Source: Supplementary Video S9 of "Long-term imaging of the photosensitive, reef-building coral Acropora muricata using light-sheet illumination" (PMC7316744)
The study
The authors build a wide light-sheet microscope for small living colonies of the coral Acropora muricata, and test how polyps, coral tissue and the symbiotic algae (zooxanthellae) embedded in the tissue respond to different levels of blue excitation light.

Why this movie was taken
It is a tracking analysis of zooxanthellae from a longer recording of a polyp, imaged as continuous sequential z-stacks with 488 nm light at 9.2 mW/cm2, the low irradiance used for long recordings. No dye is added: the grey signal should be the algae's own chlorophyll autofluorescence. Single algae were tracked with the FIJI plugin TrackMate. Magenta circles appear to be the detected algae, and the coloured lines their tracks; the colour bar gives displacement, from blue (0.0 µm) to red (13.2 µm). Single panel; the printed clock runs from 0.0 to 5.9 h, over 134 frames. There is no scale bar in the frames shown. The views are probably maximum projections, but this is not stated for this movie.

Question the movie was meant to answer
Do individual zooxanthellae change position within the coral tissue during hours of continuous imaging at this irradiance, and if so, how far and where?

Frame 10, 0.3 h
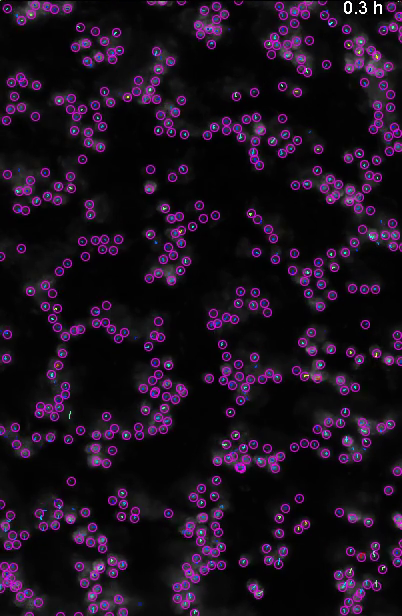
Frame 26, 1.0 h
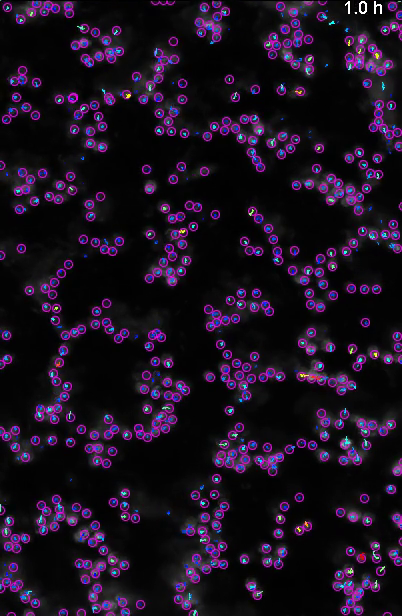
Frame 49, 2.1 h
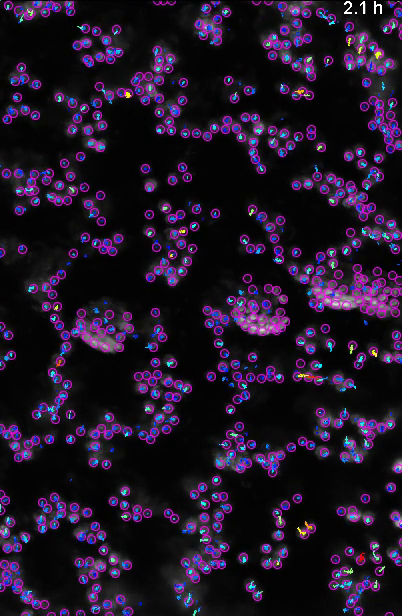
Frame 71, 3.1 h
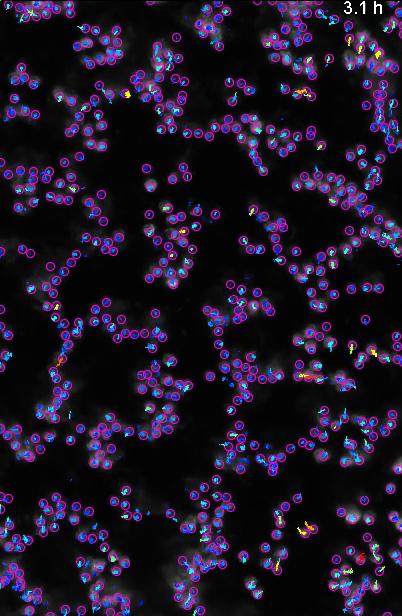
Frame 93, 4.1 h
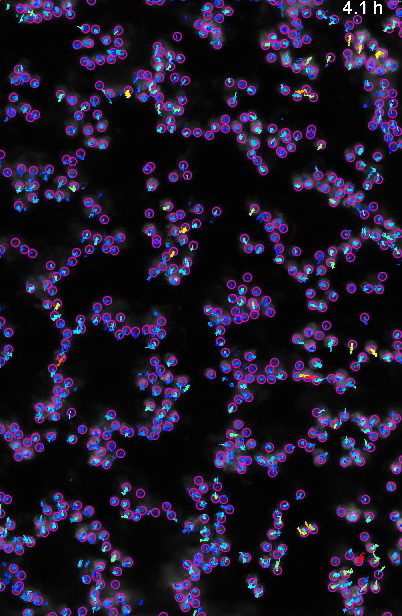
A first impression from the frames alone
Rounded bodies packed with zooxanthellae repeatedly visit and leave; one wanders and doubles back. Compact bodies about six detection circles across, densely filled with chlorophyll-bearing algae, appear at single time points. At 3.3-3.6 h one stays for eight consecutive time points, shifting and reversing, while residents beneath reappear unmoved. The background does not explain them. Earlier notes favour passive pellets or detached alga-filled tissue. Another possibility is an animal or ciliate carrying algae: from other work, some ciliates on diseased Acropora are packed with ingested zooxanthellae, and some small acoel flatworms on corals host dinoflagellates. Doubling back fits either a self-propelled body or one circulating in ciliary currents. Nothing here identifies an outer cell or cilia, and the notes exclude a tentacle attached to the polyp in view only from the wider recording.

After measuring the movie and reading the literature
Loose-looking balls of algae pass over coral
In one recording of one Acropora colony, balls roughly 30-55 micrometres across and packed with symbiotic algae repeatedly appear above tissue whose own algae stay in place, and the movie cannot show whether they are shed clumps, scraps of coral tissue or small living organisms.

What the balls are was not testable: projections every 2.8 minutes show neither cilia nor a membrane, and cannot separate swimming from drifting. No independent repeat was found (0 of 3 other recordings, sampled at 15 frames each), and the automatic search in them failed.

The observation itself is confirmed. In the tracking movie, dense balls of algae appear at 15 time points between frames 22 and 91, eight of them consecutive (75-82), while resident algae return to the same places. The tracking movie is the right-hand part of Video S7 turned upside down. Unannotated S7 shows the same bodies, so the software did not create them. They measure roughly 28-41 by 37-55 um in 18 segmentations.

Across the rest of S7, 17 of 18 inspected detections looked body-like, some only as crescents or overlapping copies; one was loose algae. Six of the 17 lay on the far left. This makes one right-hand tentacle unlikely. It does not exclude tentacles of several neighbours or a stalk above the scan. Stalk maps covered only the right side and were ambiguous in two frames.

A body moved 63-128 um between measured time points, with reversals. Its internal pattern did not carry over in 5 of 5 pairs (0.40-0.65, against 0.91-0.98 for 6 of 6 stationary controls). Turning would explain this, but so would different bodies or partial depth sampling. Three of the five values slightly exceed the body-versus-tissue null, and smear fitting rotation appears in only 4 of 14 bodies. Tumbling is therefore not claimed.

The best-supported explanation is shed material: expelled algal clumps or rounded coral tissue, moved by water or cilia. Loose algae occur in the same recording, and Acroporidae release algae without thermal stress. That study sieved its water through 20 um mesh, so it would not have recovered such bodies. An alga-carrying organism remains possible. The disease ciliate is a weak parallel: it comes from diseased A. muricata (abstract only), and no lesion is seen here. Half of the bodies (9 of 18) are darker than background in green, half are not, so colour does not decide.

The source paper does not mention the balls in the passages read, Figs 2 and 4, or the searched supplement text. Suppl. Fig. S3 was not viewed as an image. What remains new is a live view, in one recording, of algae-packed balls passing over this coral. Fast single-plane imaging and collection of a body would settle their identity.

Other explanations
Self-propelled alga-carrying organism (ciliate, tiny acoel or other), about 25%: for: reversals and pauses with jumps. Against: no body axis, outer membrane or cilia seen; flow or ciliary currents give the same track at this sampling; no lesion is visible as in ciliate disease. | Tentacle tips from the visible or off-frame polyps, about 10%: for: tentacle tips look similar; elongated body reaching the right edge at S7 frame 19; dark patch meeting the edge at frame 79. The stalk maps covered 16 frames and only the right part of S7 (x > 750), so the far-left bodies were checked by eye only; tentacles of more than one neighbour, or a vertical stalk above the scan, are not excluded. Against: isolated complete outlines well inside the frame (for example frames 77, 109, 110, 122) with no green-rimmed stalk. | Artefact, about 3%: bodies are in unannotated S7. But two or three images in one frame may be one body caught at several moments of a scan.

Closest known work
PMC4262390 (opened by keyword) is the nearest: two Acroporidae expel Symbiodinium, mainly degraded forms, even without thermal stress. Same: algal release from unstressed acroporids. Differs: algae counted in collected water sieved through 20 um mesh, which would remove bodies this size; no live tracking. Left as new: algae-packed balls tens of um wide seen live over A. muricata in one recording. PMC6462045 (opened by keyword): live-imaged Pocillopora spews bacteria-laden mucus when infected; differs in species, infection and no algal balls described in the passages read. PMC4785229 (listing only): coral-on-a-chip imaging; not read. PMC4964940 (abstract only): histophagous ciliate in diseased A. muricata; no lesion visible here. Seven searches found no paper on free motile algae-filled balls over healthy coral, in the openly licensed part only; ciliated coral tissue balls are a memory lead, untested.

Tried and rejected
One tentacle from one right-hand neighbour was my first hypothesis; the whole-field search made it unlikely, but not tentacles from several neighbours. Stalk maps were ambiguous at frames 19 and 79 and did not cover the left. Counting algae per body failed (3 to 125 peaks). Green/red ratios did not identify host tissue. The claim of constant size was dropped: axes vary from 36 to 53 and 48 to 71 px. The claim of tumbling was dropped: the pattern test has a control only for stationary algae, none for a known moving body, and smear is seen in only 4 of 14 bodies. The detector list in a check includes polyp, tissue and loose-algae changes, so no total number of visits is given. The transient detector failed in S2, S6 and S10.

